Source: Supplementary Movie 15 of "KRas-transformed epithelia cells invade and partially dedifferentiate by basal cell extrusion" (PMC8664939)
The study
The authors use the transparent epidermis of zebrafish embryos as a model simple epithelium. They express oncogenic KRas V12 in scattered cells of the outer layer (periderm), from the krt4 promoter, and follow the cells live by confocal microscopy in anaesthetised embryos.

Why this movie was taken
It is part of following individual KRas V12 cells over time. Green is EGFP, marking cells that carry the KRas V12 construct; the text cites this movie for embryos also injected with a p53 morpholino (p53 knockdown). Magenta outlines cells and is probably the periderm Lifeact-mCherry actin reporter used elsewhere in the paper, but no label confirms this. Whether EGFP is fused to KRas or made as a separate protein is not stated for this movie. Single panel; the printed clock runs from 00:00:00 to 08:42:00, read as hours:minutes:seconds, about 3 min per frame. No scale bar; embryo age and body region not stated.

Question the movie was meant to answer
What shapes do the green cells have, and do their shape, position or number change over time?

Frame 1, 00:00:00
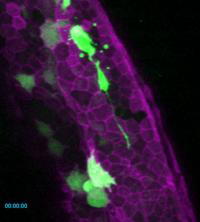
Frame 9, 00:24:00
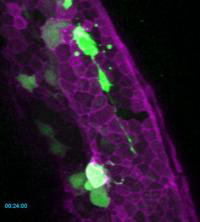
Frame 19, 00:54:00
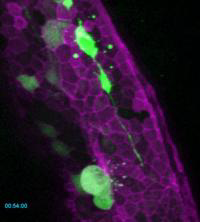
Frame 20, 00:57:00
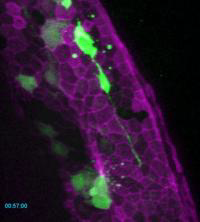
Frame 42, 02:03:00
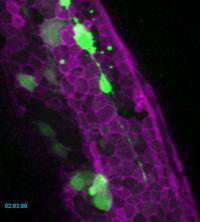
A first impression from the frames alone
A KRas V12 cell grows an axon-like process many cell widths long while its body stays put. Seen: the tip advances by at least six epithelial cell widths along a nearly straight path that does not follow cell borders. It pauses and resumes in bursts, and the body barely translocates. Established: periderm cells are flat polygonal cells and do not normally bear such processes. Inference: this could be an oncogene-induced tunnelling or invasive protrusion, a tethered motile tip, or a misidentified non-periderm cell such as a neural or pigment-lineage cell expressing the construct ectopically. Each reading would be notable.

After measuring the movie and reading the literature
Green cell extends long thin nerve-like process
In this one movie, one bright cell carrying the cancer gene KRas sends out a thin, nearly straight, beaded process that creeps about five skin-cell widths in under nine hours while its body stays put; the paper itself presents this movie as a cell with neuron-like projections.

What cannot be tested comes first. This movie holds no neuronal marker, no depth and no record of where the green cell came from, so it cannot say what the cell is. Everything below rests on one process of one cell.

The process itself is real. Its tip is detected in 175 of 175 frames and moves 79 px in 8.7 hours, to the edge of the field; four parallel control lines show no such track. Neighbouring epithelial cells are 15-16 px across, so the tip grows about five cell widths, slightly under the first reader's six. The path is nearly straight, runs almost parallel to the body edge and crosses as many cell outlines as lines beside it. The body moves a few pixels, about as much as the tissue. Growth is quick for 90 minutes, nearly stalls for about three hours, then resumes. The end is a bulb that sometimes splits, and a bead travels outward along the shaft. Two of my earlier details were wrong: a late burst was lost detection, and a supposed returning bead was a second bead.

The form suggests a growing nerve process. The speed is less supportive. At an assumed 20-40 um per cell it averages about 12-23 um per hour, while long zebrafish Rohon-Beard central axons grow at about 50 and peripheral ones at about 41. Scale, stage and axon type are unknown, so this neither proves nor excludes a neuron.

The finding is in the paper. The authors title this movie as a KRas cell 'with bipolar projections, similar to a neuron'. They report such cells in about half of KRas/p53-morphant embryos, plot them in 56 KRas and 57 membrane-GFP embryos, and show acetylated tubulin in some. The GFP-only control that the first reader asked for therefore exists: one of 57 embryos, by the authors' rebuttal. It favours a KRas effect on how often such cells appear, not on what they came from.

Reviewers asked whether these were ordinary neurons expressing the construct by accident. The authors answered with misexpression counts, but the plotted classes are melanocyte, muscle and notochord, with no neurons. They also said that the cell in Supplementary Fig. 4a has Lifeact; here, spindle red is no higher than the sheet, a weak measure in compressed video. Because the process is present at frame 1, conversion from periderm is not seen. I put a misexpressing neuron or other elongated cell at about 45% and the authors' conversion at about 35%.

None of four other movies shows such growth, but none was made to test it. What is left as new is the pace of one tip.

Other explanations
1) Ordinary neuron, or other axially elongated cell such as glia, misexpressing the construct (about 45%). For: axis-parallel course; spindle red 69-81 against sheet 72-76, so no clear Lifeact of its own (weak, since block artefacts and overlying cells dominate); the misexpression plot scores melanocyte, muscle and notochord and no neuron class; reviewers raised it. Against: neuron-like cells in 1 of 57 CAAX embryos, similar misexpression numbers claimed for both constructs, slow rate (above). KRas favouring survival of misexpressing neurons would fit both, as the reviewers noted. 2) Invasive or tunnelling protrusion of a non-neuronal cell (about 13%). For: slower than normal Rohon-Beard axons, length. Against: no target cell or body translocation seen in 8.7 h. 3) Retraction fibre or tether behind a migrating fragment (about 6%). For: bright distal bulb. Against: bulb splits and a later bead moves out from behind. 4) Drift, bleaching or display artefact (under 1%): drift 4 px or less against 79 px; controls do not show the line. Identity rivals 1 and the authors' reading both count as neurite-type except for glia or other elongated cells.

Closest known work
PMC8664939 (source, passages opened): nearest; same movie, same neuron-like description. Left as new: only the tip kinetics and bead movement of one cell. PMC3121664 (passages opened): live Rohon-Beard axons with growth cones in zebrafish; similar form, but long axons there grow faster than my estimate, and no KRas. PMC4221567 (passages opened): krt4:HRasV12 zebrafish epidermal cells change shape with active protrusions; axon-like processes not described in the passages returned. PMC6940020 (passages opened): axon-like protrusions 5-10 cell diameters long in small cell lung cancer; different tumour, driver and system. PMC12212647 (abstract only): dendritic Merkel precursors from keratinocytes with filopodia, no oncogene.

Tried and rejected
First automatic path jumped to a wrong feature; replaced by a hand-anchored spline. Tip dropout in frames 127-145 made a false 43 px/h burst; re-detection gives a steady 118-128 px there. Bead falling back: withdrawn, two beads. 'Rate matches Rohon-Beard axons': withdrawn, because for this length the published rate is higher. Red signal as proof of identity rejected. Drift rejected. Searches for another report of neuron-like KRas periderm cells gave only the source; a search for keratin-promoter misexpression in neurons gave nothing relevant.

